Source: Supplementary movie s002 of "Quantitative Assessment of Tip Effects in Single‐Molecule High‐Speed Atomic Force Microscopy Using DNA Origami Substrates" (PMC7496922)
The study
The authors use a cell-free single-molecule assay to ask whether the rapidly scanned tip in high-speed AFM affects protein-ligand binding. Triangular DNA origami carry biotin on short flexible spacers: one single biotin at the centre of each of the three sides (monodentate site) and a biotin pair at one end of each side (bidentate site), six sites per triangle. They are immobilised on mica and incubated for at least 1 h with excess streptavidin.

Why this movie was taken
It is one of a series at different line rates and set point ratios. The clock (about 51 s per frame, 512 lines) implies 10 Hz; the set point ratio is not printed, probably 0.7 from file order. Single panel, about 1×1 µm, free amplitude 3.3 nm, 12 frames from 51 to 614 s. No fluorescence: brighter colour presumably means greater height; bound streptavidin appears as spots on the triangles. Scale bar 200 nm.

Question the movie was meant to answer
Does streptavidin occupancy of the single and paired biotin sites change during continuous scanning under this setting?

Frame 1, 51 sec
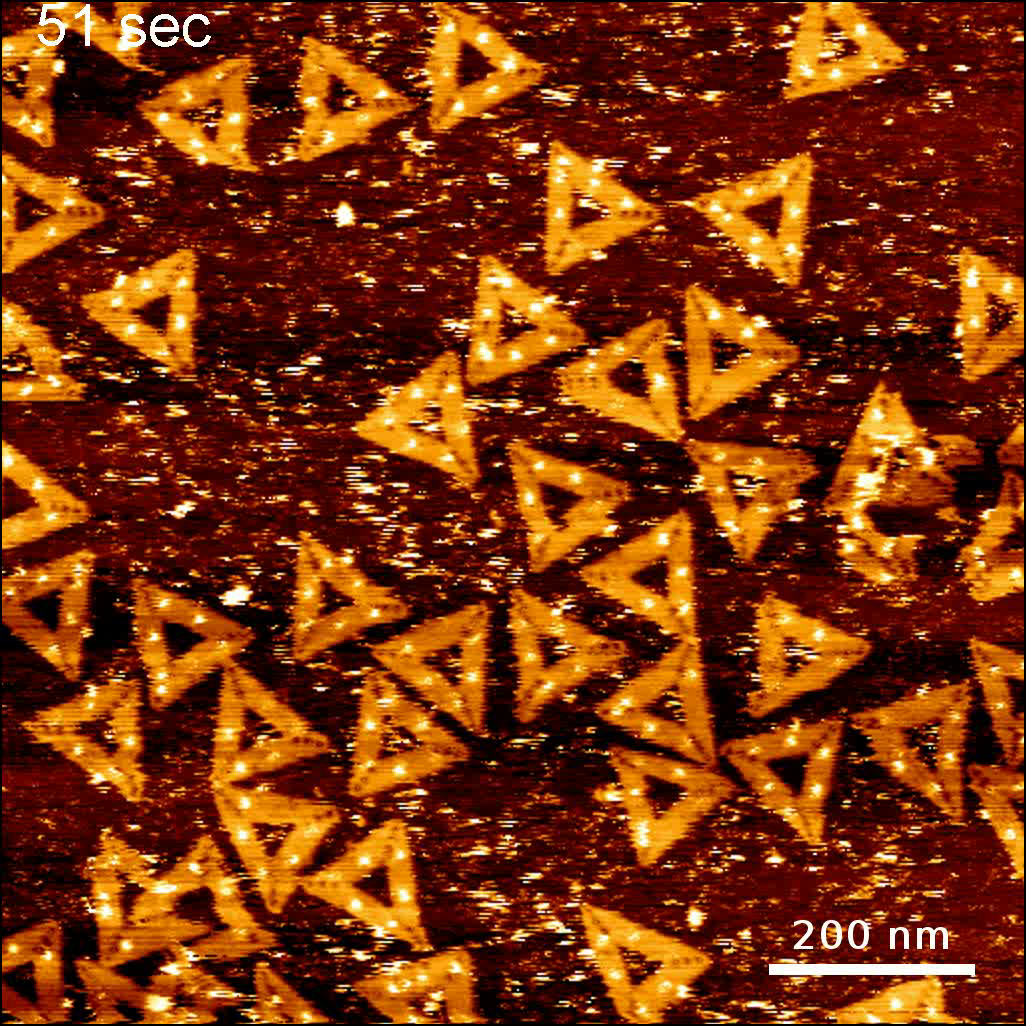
Each DNA origami triangle is a rigid molecular pegboard, probably held flat on mica by cations bridging its phosphates to the negatively charged surface. Its biotins, on flexible spacers, capture streptavidin, a roughly 5 nm tetramer with four deep binding pockets. In solution this bond normally lasts hours to days, so little spontaneous release is expected over ten minutes. At a single biotin, one rupture can free the protein; at a pair, one tetramer can hold both ligands, and if one lets go the other keeps it close enough to rebind. The experiment asks whether repeated tip contacts load these bonds enough to empty sites, and whether the second biotin protects against that.

At 51 s the system is well loaded. Most triangles are intact and carry several compact, tall spots at mid-side and nearer the corners, as expected for streptavidin at both site types. Some expected positions lack a clear spot; these may never have filled, may lack a biotin, or may already have lost protein during this first scan. Short streaks on the mica and inside some central openings are probably loosely adsorbed excess streptavidin moving between scan lines, a possible reservoir for rebinding. One misshapen, torn-looking assembly among the intact triangles is already present, so its origin cannot be assigned to scanning.

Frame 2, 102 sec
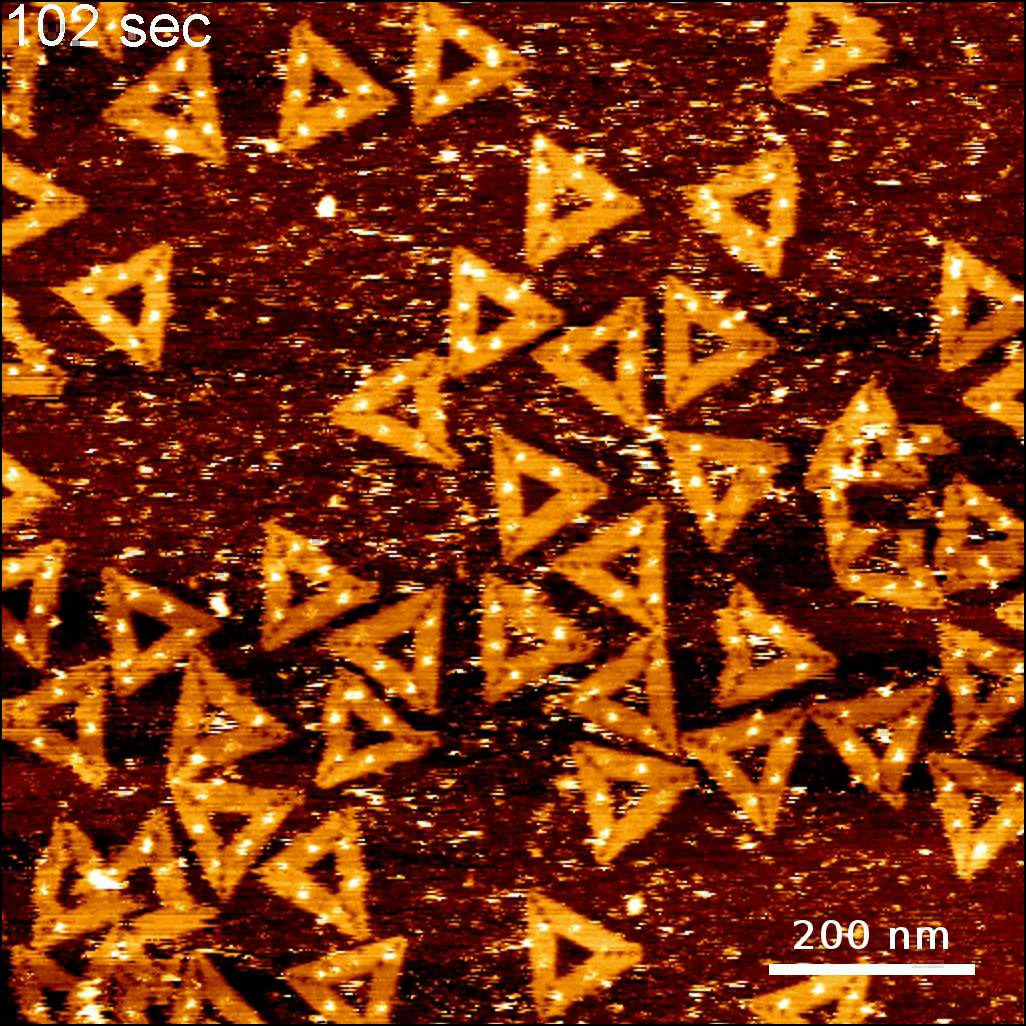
Most biotin sites keep their streptavidin through this second pass. The field drifts by about 30 nm and most triangles hold their shape and orientation, so the bonds and the DNA largely survive the tip contacts. The mica's hold is already uneven: one triangle at the upper left turns about 15° counterclockwise and one in the central row about 10–15° clockwise, both keeping several spots.

Exchange is visible in places. In the lower-left cluster, one triangle's mid-side spot fades while a spot appears on another side, with streaks in its central opening. The triangle above it gains a spot, and a neighbour's streaky patch becomes a compact spot. Counted over 34 triangles, filled single sites stay near 79% while filled pairs rise from about 79% to 84%. The gains probably reflect mobile excess streptavidin filling vacant biotins, or protein becoming better resolved; the fading may be unbinding, or protein displaced on its spacer, so one frame cannot settle it.

A much taller patch between two touching triangles is probably an aggregate. The torn assembly has changed outline, now showing more of a triangular frame in its lower part, which suggests loosely held DNA is being rearranged.

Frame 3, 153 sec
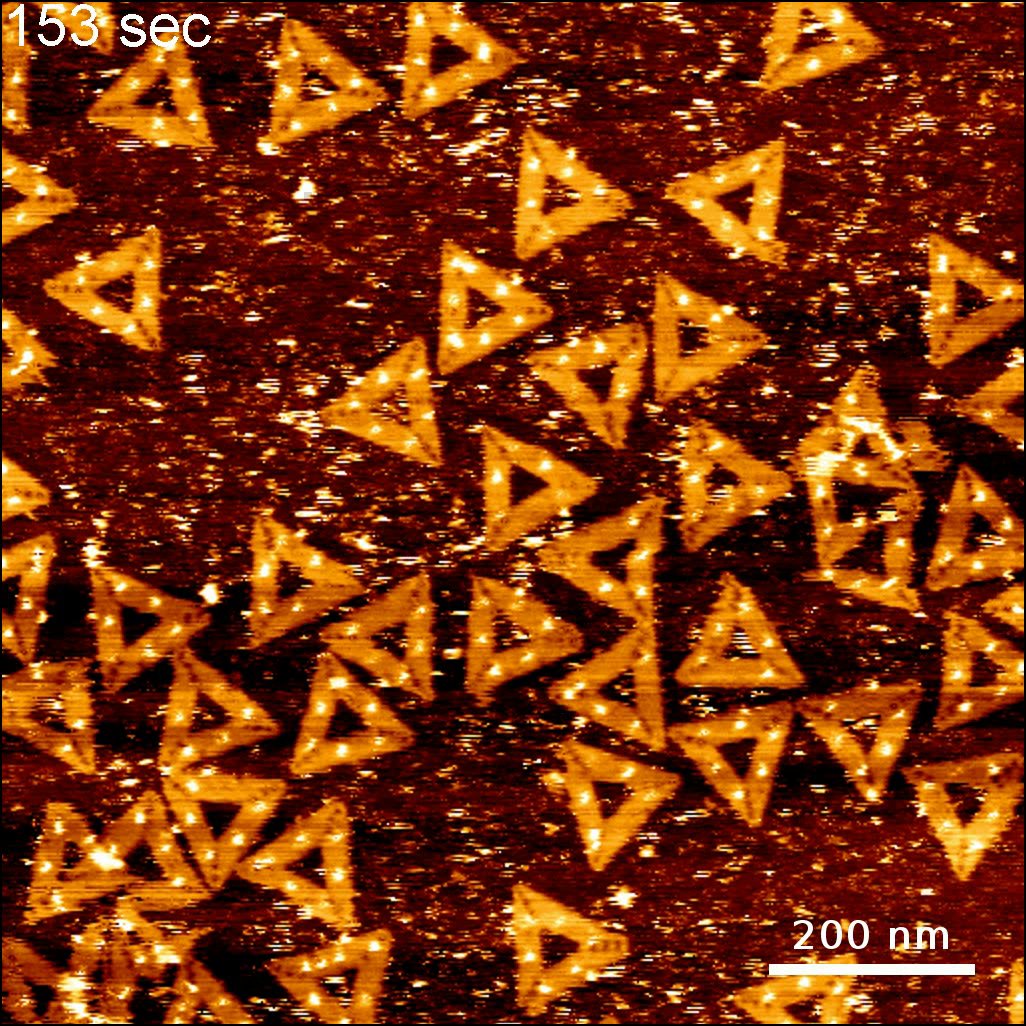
The mica's hold on the DNA gives way more clearly now, before the streptavidin-biotin bonds do. The triangle left of the torn assembly and the one below it each pivot by about 20–25°, most simply clockwise, and one in the central row just above turns by about 10° in the same sense. A triangle at the right edge turns almost 20° the other way. Three-fold symmetry means a larger turn would leave the same outline. Most neighbours shift together with the drift, so these turns are local. Tip drag probably supplies the torque while cation bridges break and re-form, though thermal sliding could contribute.

The turned triangles keep their shape and several streptavidin spots, so whole-origami motion need not strip ligand-bound protein. In the lower turned triangle, one mid-side single-biotin position has stayed empty since the first pass and turns with the frame, while streaks stay in the central opening, suggesting mobile protein confined by or loosely tethered to the frame. Across the field, filled pairs reach about 91% and filled singles about 82%, so the turning brings no net loss.

The torn assembly now has a tall strand across its upper part and a rearranged lower frame, probably loose or overlapping DNA still being moved.

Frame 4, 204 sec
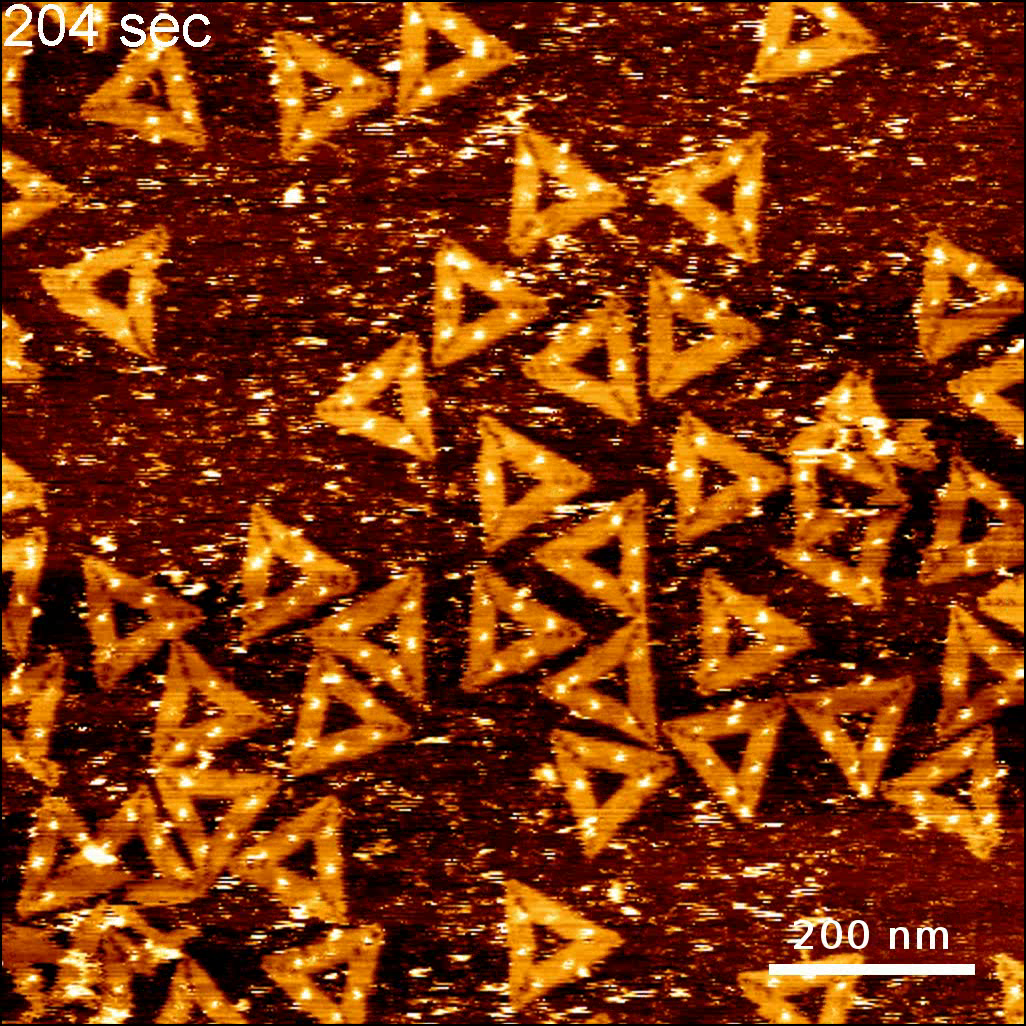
A few weakly anchored origami keep turning while most neighbours stay put, so adhesion to the mica differs between triangles. The triangle below the irregular assembly, which had already pivoted, swings again by roughly 30°. The one in the central row turns too, and so does one near the right edge, whose corner pointed down and now points sideways. Tip drag probably keeps breaking and re-forming their cation bridges. Several end with one side roughly perpendicular to the scan lines, which might reflect the scan direction or preferred binding to the mica lattice, but others do not.

Streptavidin rides along: the re-turned triangle keeps several spots, and streaks persist in its opening, supporting protein tethered to or trapped by the frame. No clear net loss of occupancy is evident.

The assembly's tall strand has broken into patches, and its lower part closes into a spot-bearing, nearly triangular frame. My "torn" label now looks too narrow; overlapping origami, perhaps with damaged DNA, fits better.

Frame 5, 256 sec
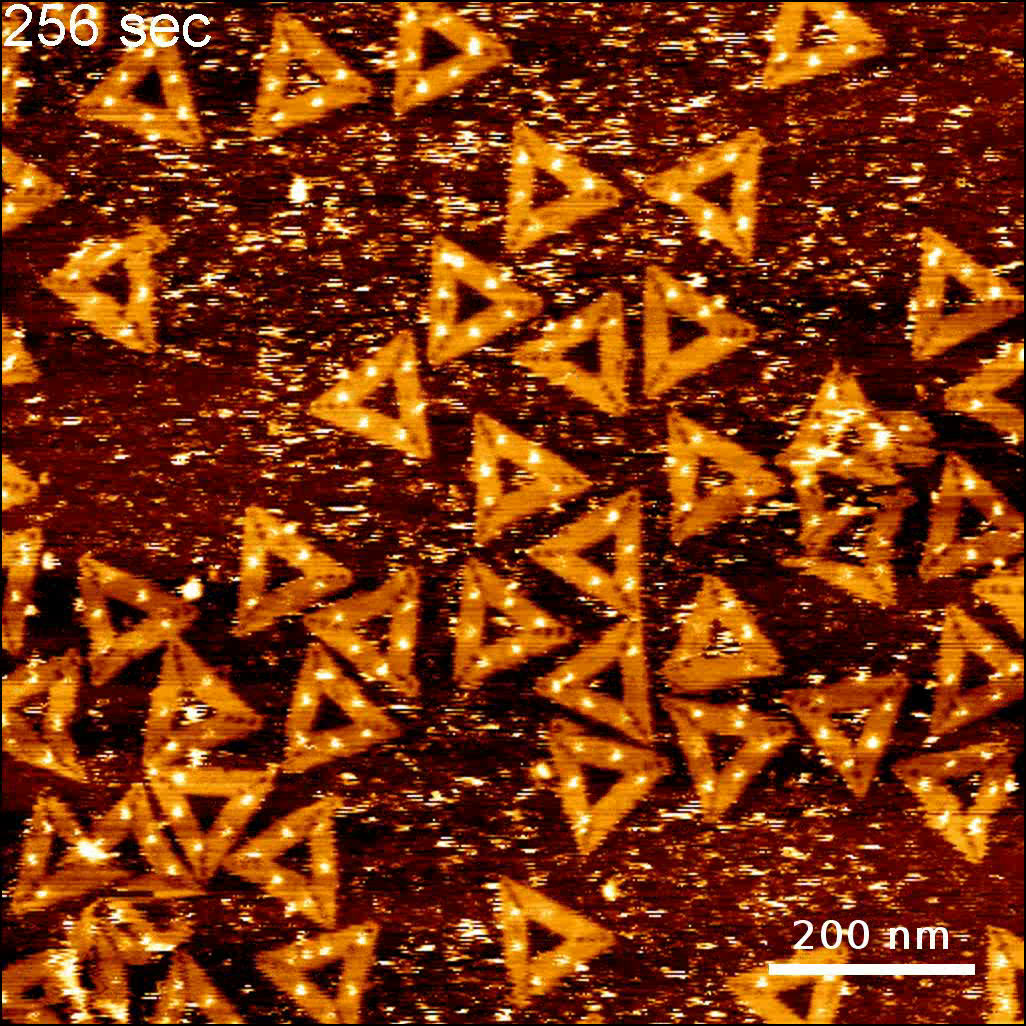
Weakly held origami are still slipping over the mica. The restless triangle below the overlapping assembly turns again, by roughly 20° clockwise, and now rests one side nearly along the scan lines, which weakens my idea that sides settle perpendicular to them. The triangle just beneath it, steady until now, pivots by a similar 20–25° in the same sense, leaving their facing sides closely packed; contact or shared tip drag may link the two moves. The triangle near the right edge swings more than 20° back from its last turn.

Streptavidin occupancy changes both ways. The restless triangle shows no clear spot along its lower side while streaks crowd its opening. The single-biotin site there has been empty since 51 s, so the change is a weaker spot at the paired site near the corner, from protein detaching or swinging on its spacer. Better-anchored triangles left of the assembly gain compact spots near corners, probably free streptavidin binding or loosely held protein becoming stable enough to resolve. The triangle that pivots beneath the restless one keeps all six spots, so turning does not itself empty sites.

The assembly now separates into an upward-pointing frame over a distorted lower one, further supporting two overlapping origami. The lower frame's offset pieces could reflect slipping mid-scan rather than broken DNA.

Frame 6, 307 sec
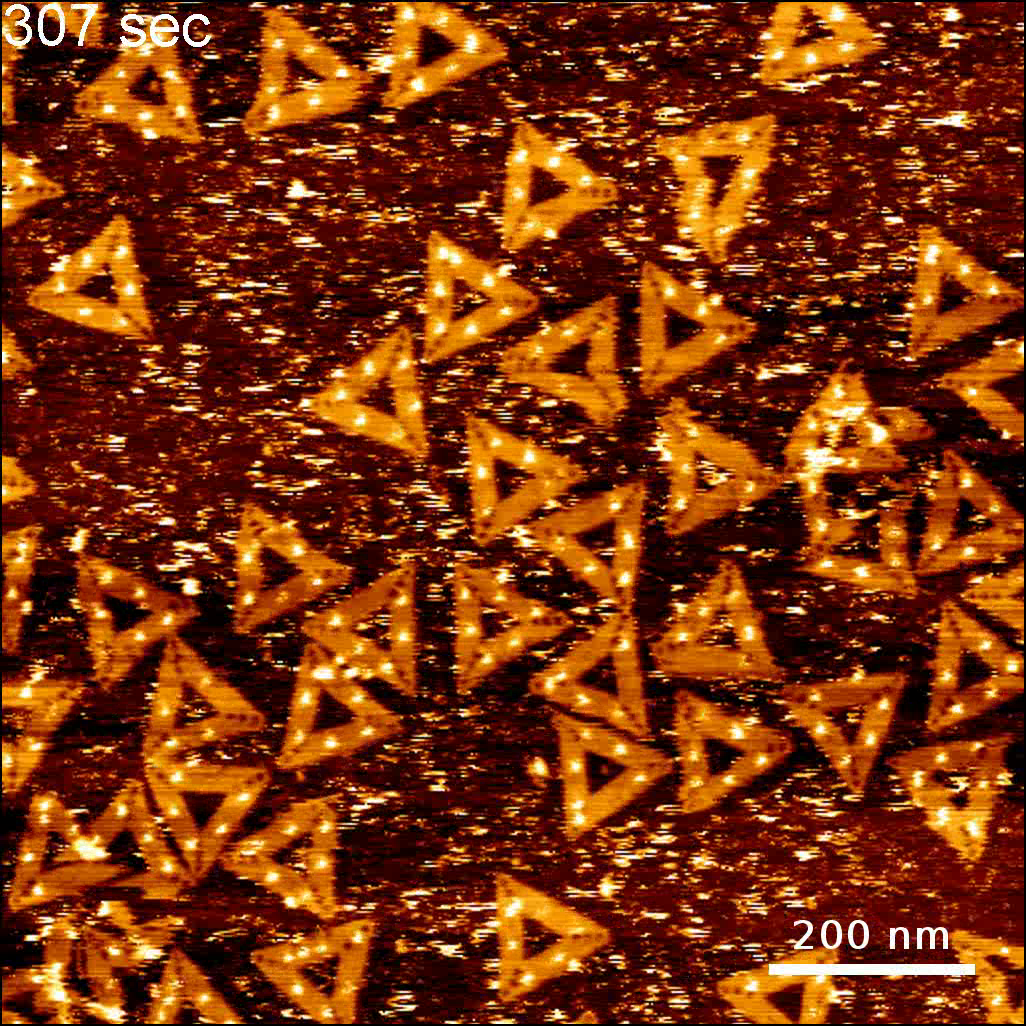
Mid-scan slipping now looks like the main source of the distorted outlines, because the weakly held DNA frames recover. The left-hand triangle, whose upper corner looked broken off at 256 s, is a clean, spot-bearing triangle again, now turned by about 15° counterclockwise, as expected if it was moving while the tip crossed it. The left-pointing triangle near the upper right now appears skewed, with a narrowed opening, probably because it turned during this pass; lasting damage cannot yet be excluded. A triangle at the left edge has also pivoted.

The restless triangle turns a further 15–20° clockwise and the one beneath it continues by nearly 15° in the same sense; their facing sides are no longer parallel, so their close packing was temporary. As the restless triangle's opening clears of streaks, compact spots sharpen along its left side. That fits tethered streptavidin settling on its spacer, though capture of free protein would look the same. Its lower side still lacks a clear spot: the single-biotin site there remains empty and the paired site near its corner has dimmed further.

In the overlapping assembly, the lower frame shows clearer sides and distinct spots. Most neighbours keep their streptavidin, with no general loss halfway through the movie.

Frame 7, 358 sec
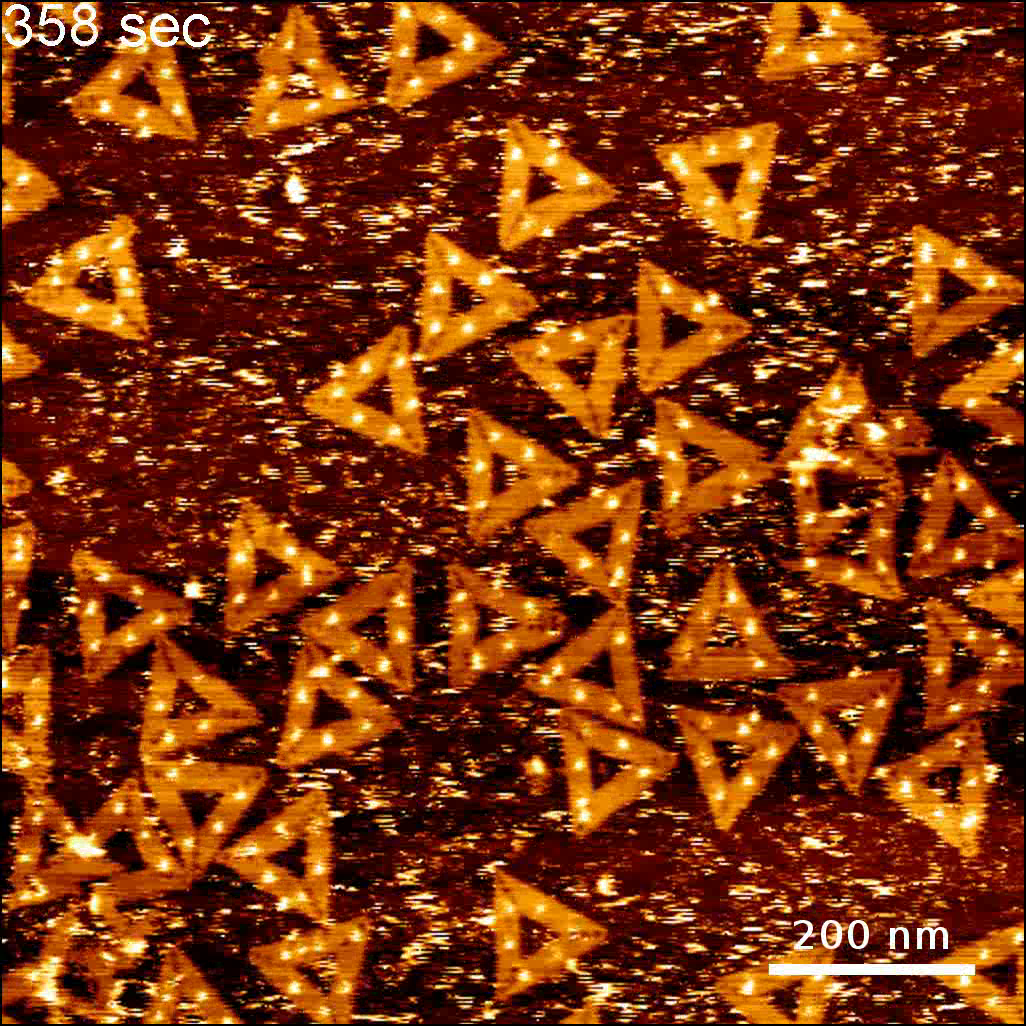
Rotation over the mica remains the main change, and the turned origami carry their streptavidin with them. Triangles beneath the restless one and near the lower right turn roughly 15–20° counterclockwise, while one in the central row turns about 10–15° and one at the top edge somewhat less than 10°, both clockwise. The one beneath the restless triangle keeps streptavidin at all six sites, so breaking its cation bridges did not strip its protein.

The skewed triangle near the upper right is now regular, with clear spots on all three sides. That supports turning mid-scan and argues against lasting damage.

The restless triangle turns only about 10° counterclockwise. Its clearest spots now line the right side, where the paired site near the lower corner has refilled, while those on the left have faded but not vanished. The mid-side single-biotin site on its lower side is still empty; a turn of 120° would have moved that gap to another side, so a small turn with local changes in occupancy or in protein position is the simpler reading.

In the overlapping assembly, the lower frame's right side now runs continuously up to the upper frame, probably as the DNA pieces shift. Across the better-anchored triangles, occupancy shows no general decline.

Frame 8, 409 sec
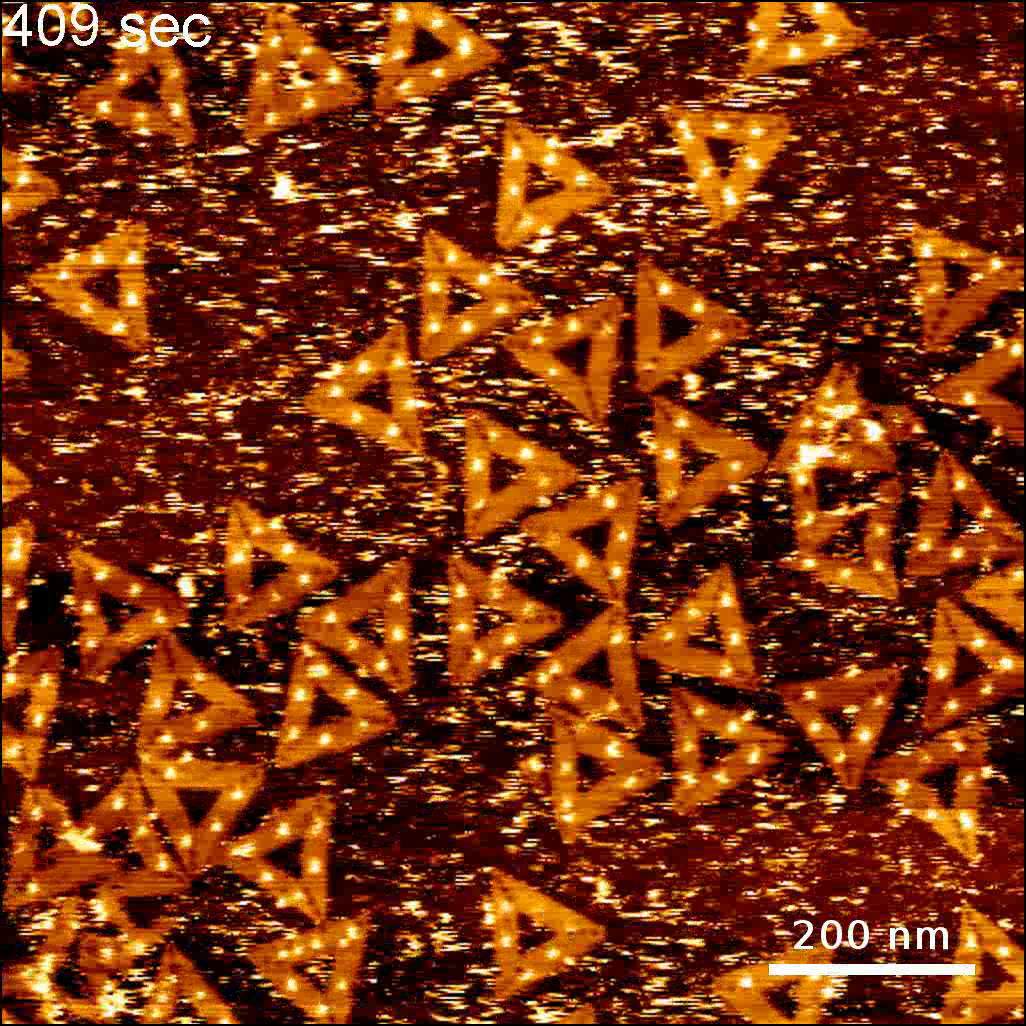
Two neighbouring origami slip over the mica as rigid bodies while their bound streptavidin stays in register with the DNA. The restless triangle turns roughly 20° clockwise; its three-spot arrangement along the right side turns with it, and two spots on its left side become sharper. The triangle beneath it turns about 15° in the same sense, with six spots keeping their order around the frame. The simplest reading is that all six of its sites stay filled, singles as well as pairs, although fast unbinding and refilling between passes would look the same. Tip drag remains a plausible cause of the turning.

The restless triangle's retained pattern favours a small turn here over wholesale exchange, and its sharper left-side spots may be tethered protein settling or new binding. Elsewhere, the triangle left of the overlapping assembly shows a clearer spot near its right corner. Most well-anchored origami keep their protein, so occupancy shows no obvious net decline.

